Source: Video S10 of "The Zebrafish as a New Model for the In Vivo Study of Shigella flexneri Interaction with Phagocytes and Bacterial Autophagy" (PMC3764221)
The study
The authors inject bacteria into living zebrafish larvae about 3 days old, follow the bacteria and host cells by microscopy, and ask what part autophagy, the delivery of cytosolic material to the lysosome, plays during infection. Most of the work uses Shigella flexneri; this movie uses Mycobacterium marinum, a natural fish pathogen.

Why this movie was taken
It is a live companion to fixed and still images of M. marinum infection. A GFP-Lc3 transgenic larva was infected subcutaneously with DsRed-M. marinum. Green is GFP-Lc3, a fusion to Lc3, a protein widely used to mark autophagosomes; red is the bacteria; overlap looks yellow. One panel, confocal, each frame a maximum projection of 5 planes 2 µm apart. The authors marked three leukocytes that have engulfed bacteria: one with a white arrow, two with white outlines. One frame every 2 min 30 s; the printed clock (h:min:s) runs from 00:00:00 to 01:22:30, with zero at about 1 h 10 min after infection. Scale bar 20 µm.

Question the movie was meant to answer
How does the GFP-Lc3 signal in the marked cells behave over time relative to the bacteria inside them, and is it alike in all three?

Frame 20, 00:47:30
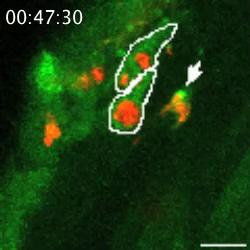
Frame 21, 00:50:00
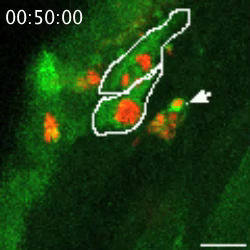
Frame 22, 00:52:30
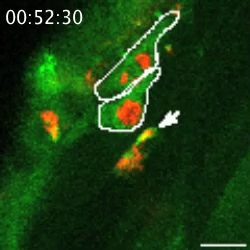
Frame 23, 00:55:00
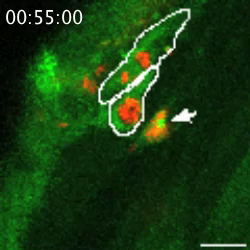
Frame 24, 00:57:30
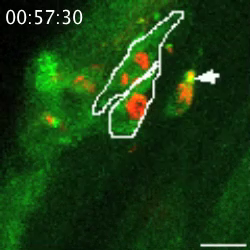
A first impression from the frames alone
The Lc3-rich leukocyte shuttles back and forth at a near-regular interval and returns to almost the same place. Frames: far excursions toward and past the lower cell peak at 00:52:30, 01:05:00 and 01:17:30, two equal gaps of 12.5 min. After each one the cell returns to within a few µm of the same location (00:57:30-01:02:30, 01:10:00-01:15:00, 01:20:00-01:22:30). A smaller excursion at 00:35:00-00:37:30 also reversed, so the amplitude seems to grow before shuttling sets in. The notes describe runs, pauses and reversals, but not the regular timing or the fixed home position. Inference: this could be an oscillating polarity, an elastic tether at home, alternation between two attractants, or a walk confined to a narrow tissue track. Three excursions sampled every 2.5 min cannot establish a true period.

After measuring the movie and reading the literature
Infected immune cell retraces one narrow path
One bacteria-filled immune cell runs out and back three times along one narrow line and returns each time to within a few micrometres of the same place, more exactly than simple random-walk models give, but its apparently regular 12.5-minute rhythm could easily be chance.

First, what is missing or went against me. No uninfected cell, boundary marker or longer recording exists here, so the cause cannot be tested. I had put the return down to a narrow track alone; on testing, that explanation fits poorly.

The arrowed leukocyte, packed with M. marinum, moves as the first reader saw. This is one cell and three long trips. For about 35 min it hardly moves. After a small trip of 8 µm it makes three of 34, 26 and 17 µm, furthest out at 00:52:30, 01:05:00 and 01:17:30. Tissue drift is below 1 µm, so the cell moves, not the stage.

All three runs lie on one line: their directions agree within 7.7°, and one axis holds 98.3% of the positional variance. The line runs within 2.5-9.4° of nearby stripes, probably muscle fibres. The cell returns 3 of 3 times to one place; late home positions agree within 1.4 µm and lie within 2.7 µm of its early position. Free one-dimensional walks built from its own steps return so exactly in only 0.1-0.4% of runs, and walks with a reflecting end in 3.5%. These tests were chosen after seeing the track and ignore pauses. A track end where the cell stops, or an anchor or attractant, would each explain it; I cannot separate them. The lower outlined cell is a further candidate: in every trip the gap to its bacteria falls to about 4 µm, but any run down this line must pass it.

The rhythm does not hold up. Two equal gaps occur in 10-11% of random arrangements, and gaps within one frame in about 30%. Trips last four, two and one frames, earlier gaps were 32.5 and 15 min, and outer turning points span 16.6 µm. Reach shrinks over the long trips.

In movie S8, one Shigella-laden leukocyte also runs back and forth on one axis (97% of variance) with irregular turns, and red-laden cells enter that corner ten times at gaps of 3-10 min; identity is partly uncertain. Its axis is 21-33° off most local texture but 4° from one edge line, so fibre alignment does not clearly repeat.

The source paper uses S10 only for Lc3 recruitment; Figs S4 and 4 show no track. Bidirectional neutrophil motion in zebrafish is known at wounds (PMC6856356; also). What remains new is a single infected cell returning repeatedly to one spot: a new case of a familiar behaviour.

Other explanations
Home anchor (adhesion site or attractant), about 35%. For: home tighter than the free-walk and reflecting-end nulls; early and late homes agree within 2.7 µm; faint processes point home in frames 27-28. Against: no continuous strand; a trailing uropod looks the same; dwelling at a track end would give the same; the nulls are post hoc.
Attraction to the lower outlined cell, about 10%. For: in 3 of 3 trips the gap between the two bacterial masses falls to 4.1-4.5 µm, against mostly 12-18 µm at late home; that cell extends processes in frames 25-26 before the second run. Against: any trip down this line passes that cell; the first run goes beyond it; outer turning points differ by 16.6 µm. Membrane contact not measurable.
Cell-intrinsic oscillator of 12.5 min, about 4%. For: two equal gaps. Against: chance 10-11%, unequal durations, earlier gaps of 32.5 and 15 min, irregular S8 turns. Three cycles cannot exclude it.
Drift or splice, under 1%: neighbours stay put.
Mistaken identity, about 2%: one such cell per frame on the dark side; the 26.5 µm step into frame 27 is the weakest link.
Other causes, about 3%.

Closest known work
Nearest: PMC6856356 (opened, passages): Cxcr2 promotes bidirectional and random motion of zebrafish neutrophils at wounds. Same: leukocytes reverse in larval tissue. Differs: wounds, no infection; no repeated return to one spot in the passages read. Left as new: one infected, Lc3-accumulating leukocyte making three runs on one line and returning to one place.
PMC3401556 (opened, passages): review; forward and reverse wound migration with nearly equal velocity. Differs as above.
PMC3413999 (opened, passages): departure from wounds fits zero-drift diffusion; short-term correlated random walks. Same: stochastic motion. Differs: not on one line, not infected.
PMC4197085 (opened, passages): front-back F-actin oscillations in wound-directed medaka leukocytes. Differs: cells keep going forward.
PMC8664931 (opened, passages): model of cells under externally periodic attractant; not this case.
PMC6754587 (opened, passages): lymph-node neutrophil patrol; no matching motion.
PMC6746390 (search result only): conidia shuttling between phagocytes; different meaning.

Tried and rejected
Drift (at most 0.9 µm). Static red speck as drift marker: tracker unreliable. First track script failed on the reference cell. First S8 tracker jumped between objects; replaced with a higher threshold. Periodicity: not supported by two nulls. Growing amplitude: rejected for the long trips. My earlier view that confinement alone explains the return: tested and weakened. Fibre alignment in S8: not clearly repeated. Searches for periodic or repeated leukocyte reversals found no match.

